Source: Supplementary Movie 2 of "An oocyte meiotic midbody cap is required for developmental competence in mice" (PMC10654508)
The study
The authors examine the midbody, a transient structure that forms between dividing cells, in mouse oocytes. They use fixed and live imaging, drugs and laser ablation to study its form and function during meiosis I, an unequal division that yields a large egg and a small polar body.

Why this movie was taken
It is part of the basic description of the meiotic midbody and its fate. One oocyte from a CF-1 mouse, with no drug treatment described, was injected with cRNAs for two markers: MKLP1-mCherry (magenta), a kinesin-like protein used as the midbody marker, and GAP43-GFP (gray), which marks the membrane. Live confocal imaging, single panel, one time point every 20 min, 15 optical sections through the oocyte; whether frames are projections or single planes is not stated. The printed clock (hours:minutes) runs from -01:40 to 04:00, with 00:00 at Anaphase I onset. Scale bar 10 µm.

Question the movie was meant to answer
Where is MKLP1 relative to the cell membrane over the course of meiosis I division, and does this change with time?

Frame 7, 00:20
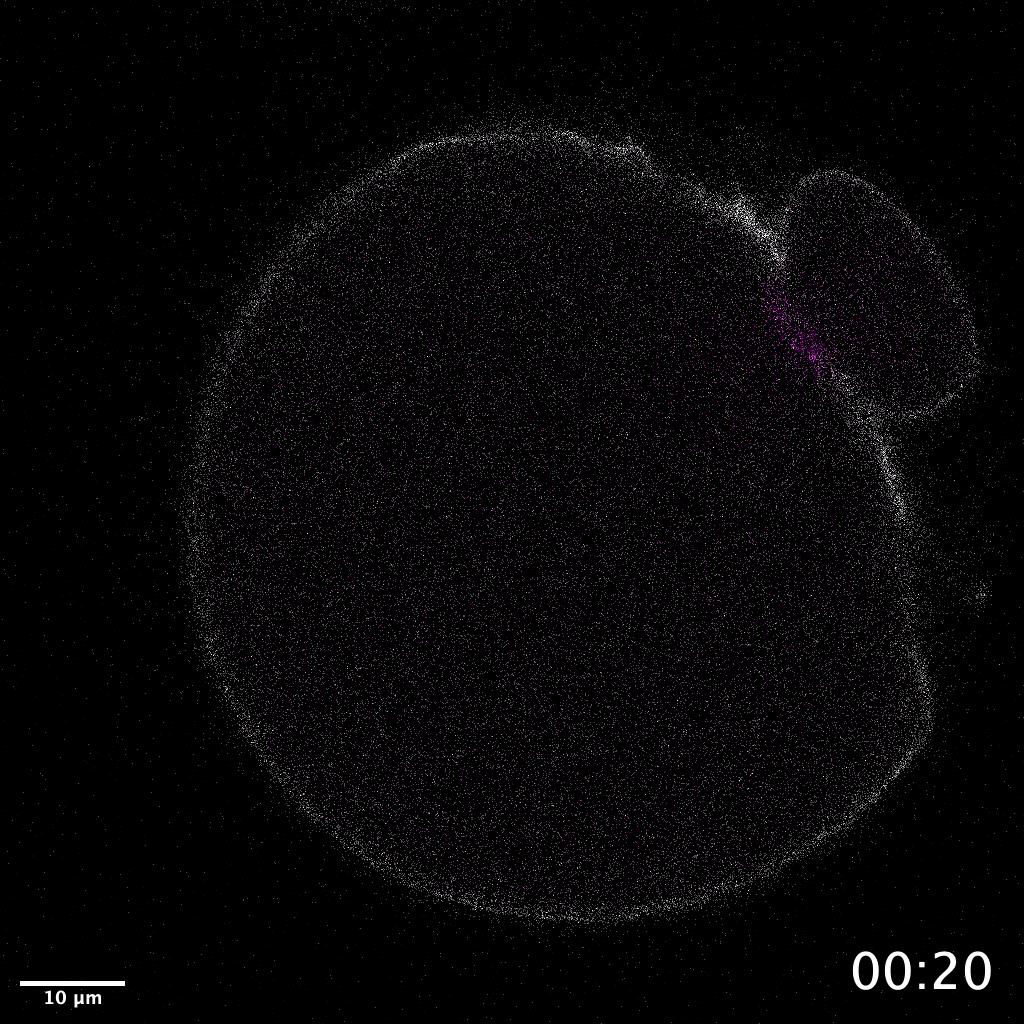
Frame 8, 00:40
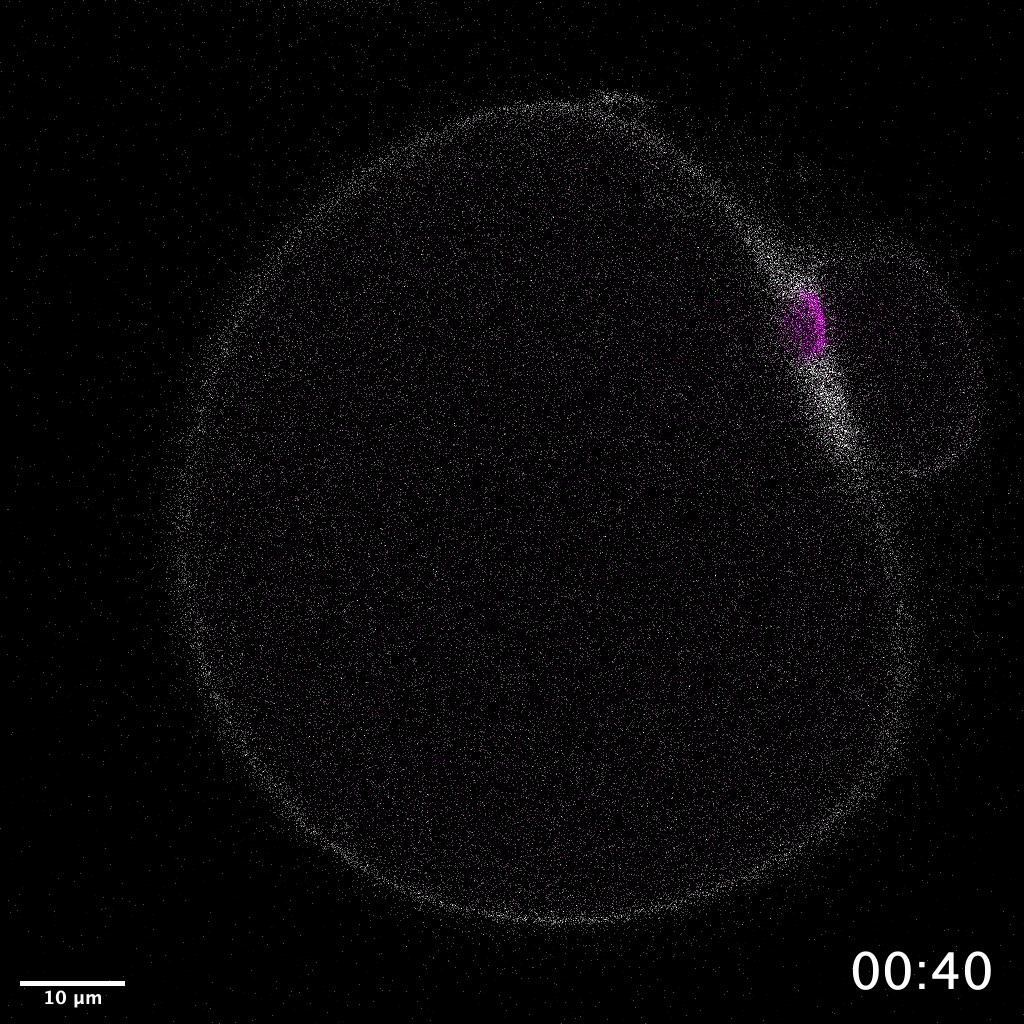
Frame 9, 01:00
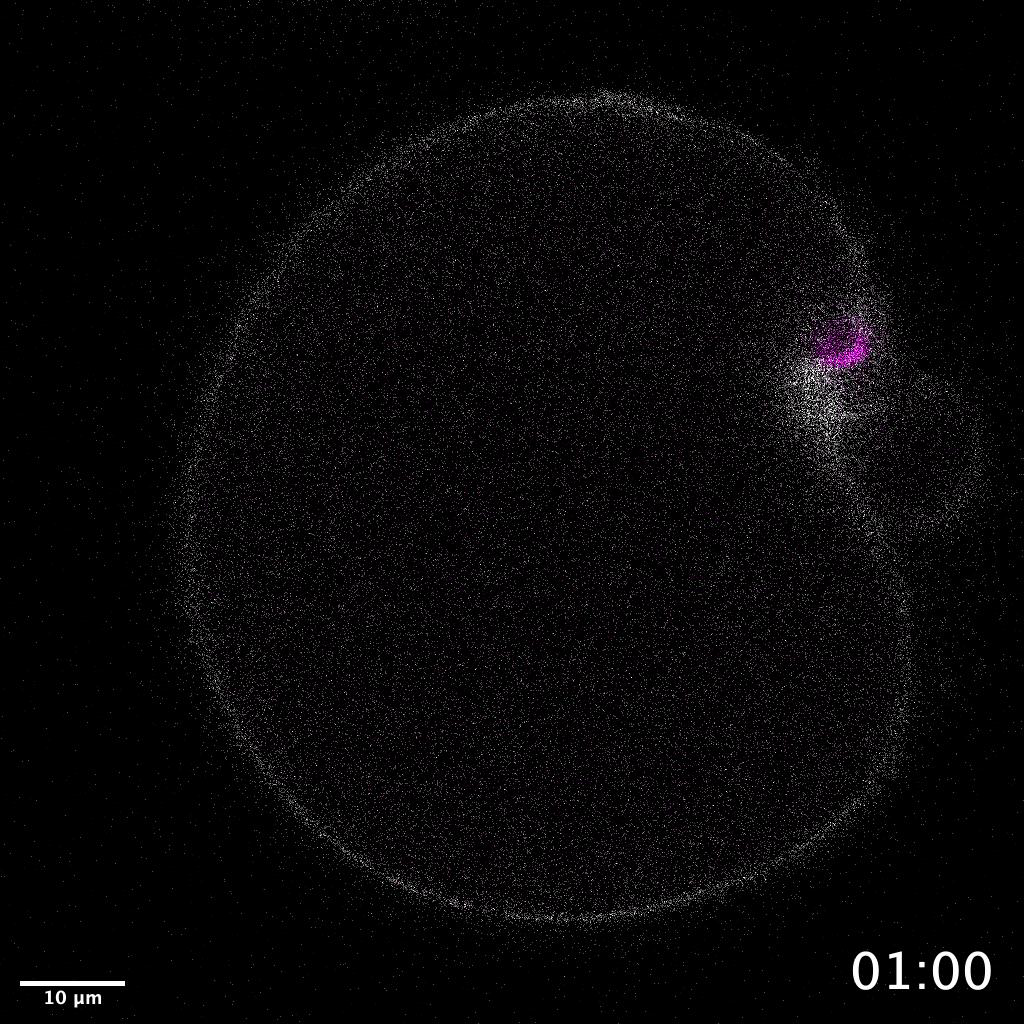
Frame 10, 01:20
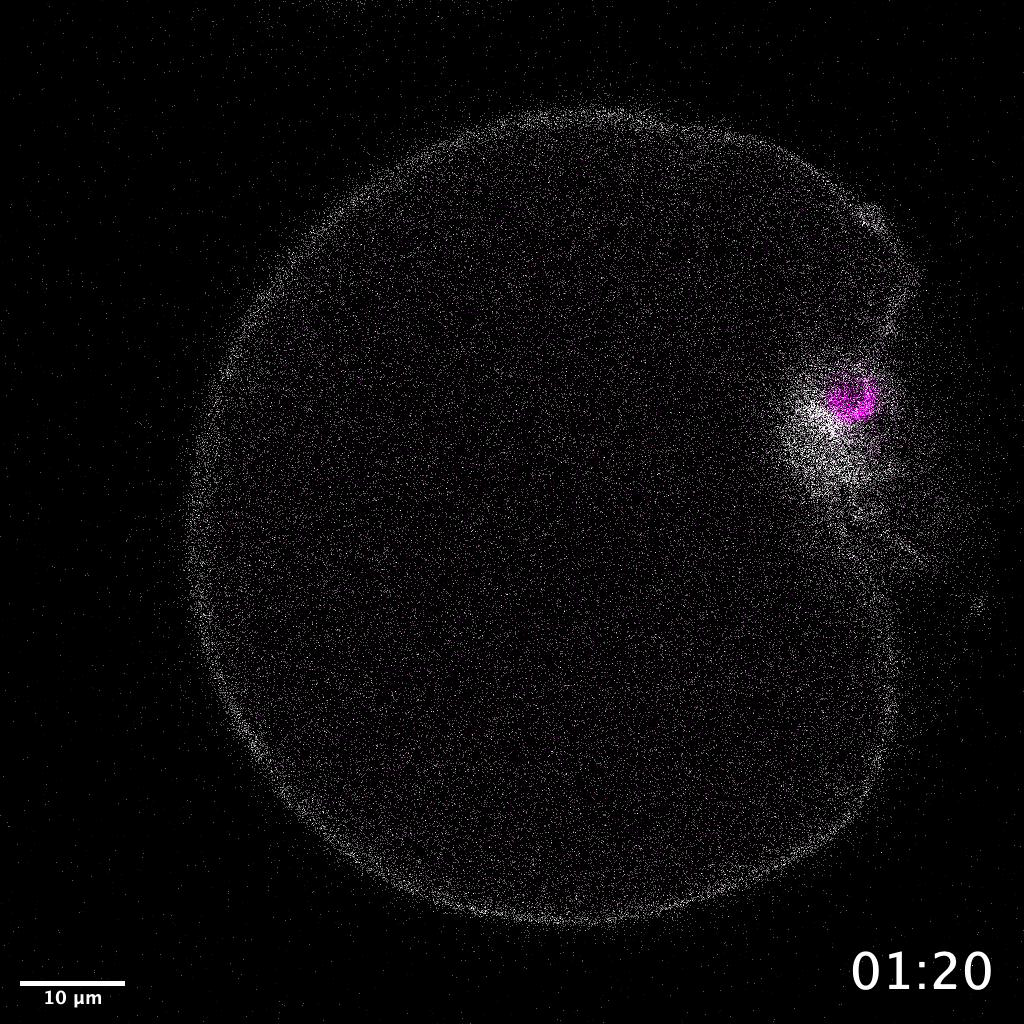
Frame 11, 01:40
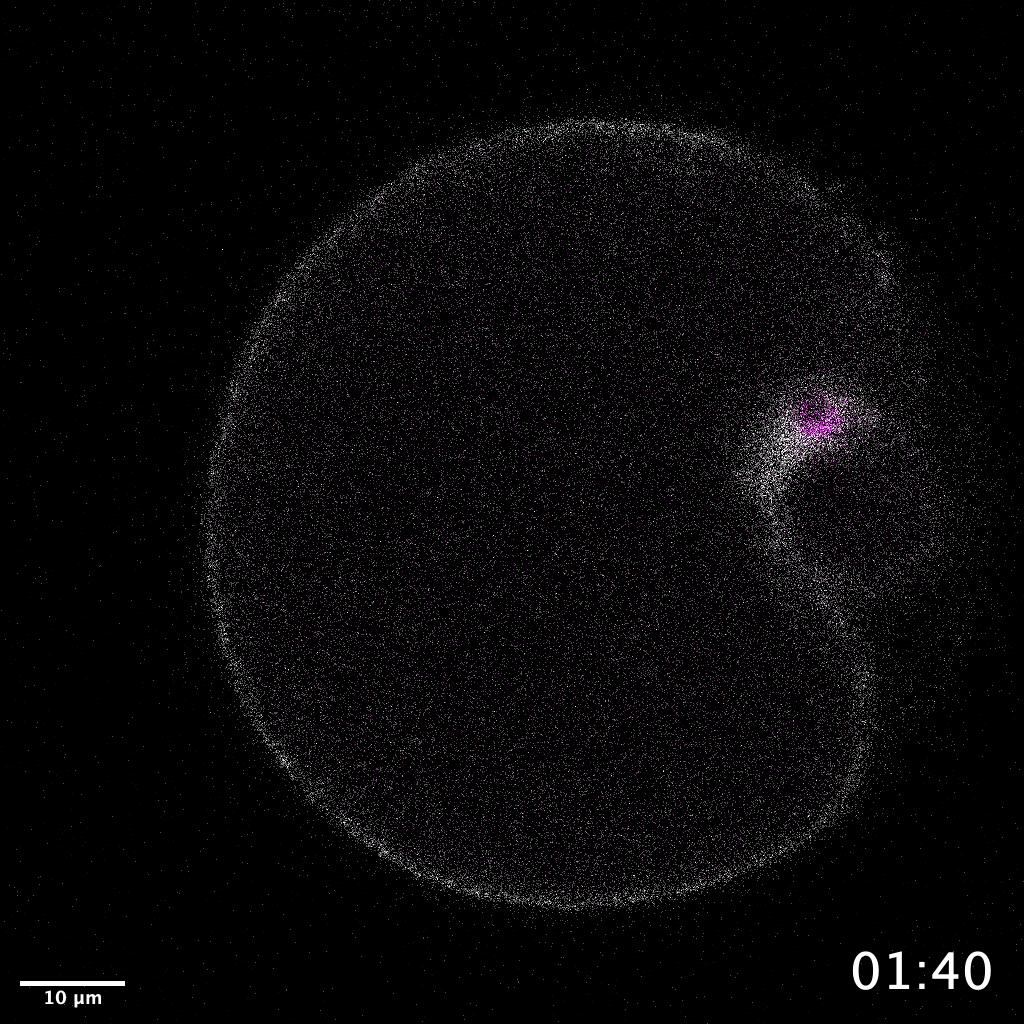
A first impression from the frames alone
A thick, one-sided GAP43 enrichment stays beside the midbody for hours and is much longer than the midbody. Frames: GAP43 strengthens beside the furrow at 00:20 and 00:40, becomes a cloud mostly on one side of MKLP1 at 01:00 to 01:40, then a seam about 14 µm long at 02:20. At 03:00 the rest of the same contact is a thin dim line, so two apposed membranes alone cannot explain it. At 04:00 it still lies mainly to one side. Inference: folded excess membrane left by ingression, dense microvilli, or vesicles delivered to the bridge, possibly a reserve for sealing it. Lopsidedness could record which side of the furrow ingressed more. Oblique sectioning could thicken it but would have to follow the midbody through many orientations.

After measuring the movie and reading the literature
Membrane-rich collar persists around one egg's midbody
In the one mouse egg filmed, a thick seam rich in membrane label, two to three times longer than the midbody, stayed around it for over two hours after polar-body pinching, reaching past the midbody on both sides but further on one; what the seam is made of was not tested.

First, the limits: this is one oocyte, seen in what appear to be single sections, and the tests that would name the material (z-stack, second membrane dye, actin or ezrin, electron microscopy) cannot be run here. The other movies opened have no membrane marker.

The seam is real; 'one-sided' needs correcting. As the polar body (PB) bulges out, membrane label brightens on the cortex on both sides of the neck, outside MKLP1. At 00:20 the upper flank is stronger, afterwards the lower, in 11 of 12 frames. The bright membrane then encloses MKLP1: overlap is 0-5% up to 01:20 and 81-100% in all eight frames from 01:40. The cloud at 01:00-01:20 is untrustworthy in shape because the section misses the PB equator.

At 02:00-03:20 the PB is a crisp ring. In 5 of 5 frames the seam is 11-13 µm long against about 5 µm of MKLP1, and 2.4-3.2 µm thick against 0.6-0.9 µm elsewhere. Its label is 8-12 times that of free PB membrane and 4-5 times that of egg cortex. The rest of the contact is oddly dim, less than one PB plus one egg membrane should be, so the fairest figure is 2.9-3.5 times that sum. The midbody lies off-centre, 7-8 µm from one end and 4-5 µm from the other. Tilt could match the width and summed signal in a thin section, but should not raise peak brightness to 3.7-5.4 times the cortex. I judge it unlikely, not excluded.

The likeliest cause, an inference, is microvillar or wrinkled egg membrane swept into the neck. PB membrane is about half as bright as egg membrane here, fitting the known loss of microvilli over the spindle, and one fixed egg in Fig. 2a has bright lobed actin beside the remnant. Vesicle delivery and clustering of a lipid-anchored probe remain open. Lopsidedness as a record of unequal ingression cannot be judged from one plane, and a sealing reserve is untested.

The paper prints the seam in Fig. 2b but says only that MKLP1 is surrounded by membrane marker and later lies in a distinct space; it did not examine scission, and a reviewer noted that the fate of the membranes was unclear. Ten searches showed no paper on a lasting membrane collar at the mouse PB neck, though membrane and lipid enrichment at furrows is a known kind of event. What is new is the measurement. The z-stacks of the authors' 20 oocytes would show first whether it repeats.

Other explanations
1. Vesicles delivered to or retained at the bridge (about 15%). For: known in somatic abscission; vesicle transport to the bridge is the subject of PMC10390626 (abstract only). Against: signal starts on the outer flanking cortex and extends 4-8 µm from the midbody centre. 20-min sampling cannot show transport, so not excluded.

2. Clustering of the GAP43 probe without extra area (about 13%). For: lipid-anchored probe (established knowledge); rafts exist in mouse oocytes (PMC3636221). Against: a 2.4-3.2 µm thickness needs more than density. Not excluded.

3. Oblique sectioning as the main cause at 02:00-03:20 (about 10%); likely a large contributor at 01:00-01:40 and 03:40-04:00. Against it, three points, all inference. Tilt widens a sheet but does not raise its peak pixel value much, while the seam's smoothed peak is 3.7-5.4x the cortex (excess over cytoplasm). Membrane adjoining the seam on the same outline is sharp. The tilt would have to follow the midbody for 5 of 5 frames. For it: width and integrated signal alone do not exclude tilt. A sheet tilted about 70 degrees in a 1 µm section would be about 2.8 µm wide and 3x brighter in sum, close to the strictest ratio above. Only the z-stack can close this.

4. Lopsidedness records which side ingressed more: cannot tell. For: the same side is stronger in 11 of 12 frames, and unilateral furrowing is known in mouse meiosis II (PMC3179692). Against: the other side is stronger at 00:20, when ingression is under way, and one plane through an off-centre collar would also look lopsided.

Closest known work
Nearest: the source paper PMC10654508 (opened, passages): same oocyte and seam in Fig. 2b. New here is only the measurement: size, thickness, excess over neighbouring membrane, persistence, and two-flanked but lopsided shape, in one cell.
PMC3690527 (opened, passages): microvilli lost over the meiotic spindle, rest of the mouse oocyte cortex microvillar; no post-furrow collar in passages read.
PMC3179692 (opened, passages): mouse meiosis II furrow first unilateral, then bilateral at the neck; no membrane-probe accumulation in passages read.
PMC7760350 (opened, passages): ascidian first polar body remnant with actin around it; different species and marker.
PMC13689505 (review, opened, passages): meiotic midbody remnant between egg and PB; no collar in passages read.
PMC8963852 and PMC3636221, opened, passages: oocyte microvilli/ERM proteins and membrane rafts; not the PB neck in passages read.
PMC10390626, PMC9550178, PMC6726632 (not opened, abstracts in search results): vesicles or specific lipids at bridge or furrow in other cells, the known general kind.

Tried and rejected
- First tilt argument (2 µm section, under 2x brightening) dropped: it depends on the assumed section thickness and fails to exclude tilt at 1 µm; replaced by the peak-intensity argument, which is also inference.
- Threshold segmentation depends on the cutoff; lengths and thickness come from the unrolled profile.
- Egg-ward/outward split rejected: flips from 0.84 to 0.23 because the egg-centre axis is not the local normal.
- Summed signal over time: peaks at 01:20, then falls; not read as loss because focus and brightness change.
- The 20x ratio at 02:20 has an unreliable denominator. Profiles at 00:40 and 03:40 are partly out of focus and not used for the headline.
- Movie 4 wedge: area depends on field edge and threshold; treated as no evidence for membrane.

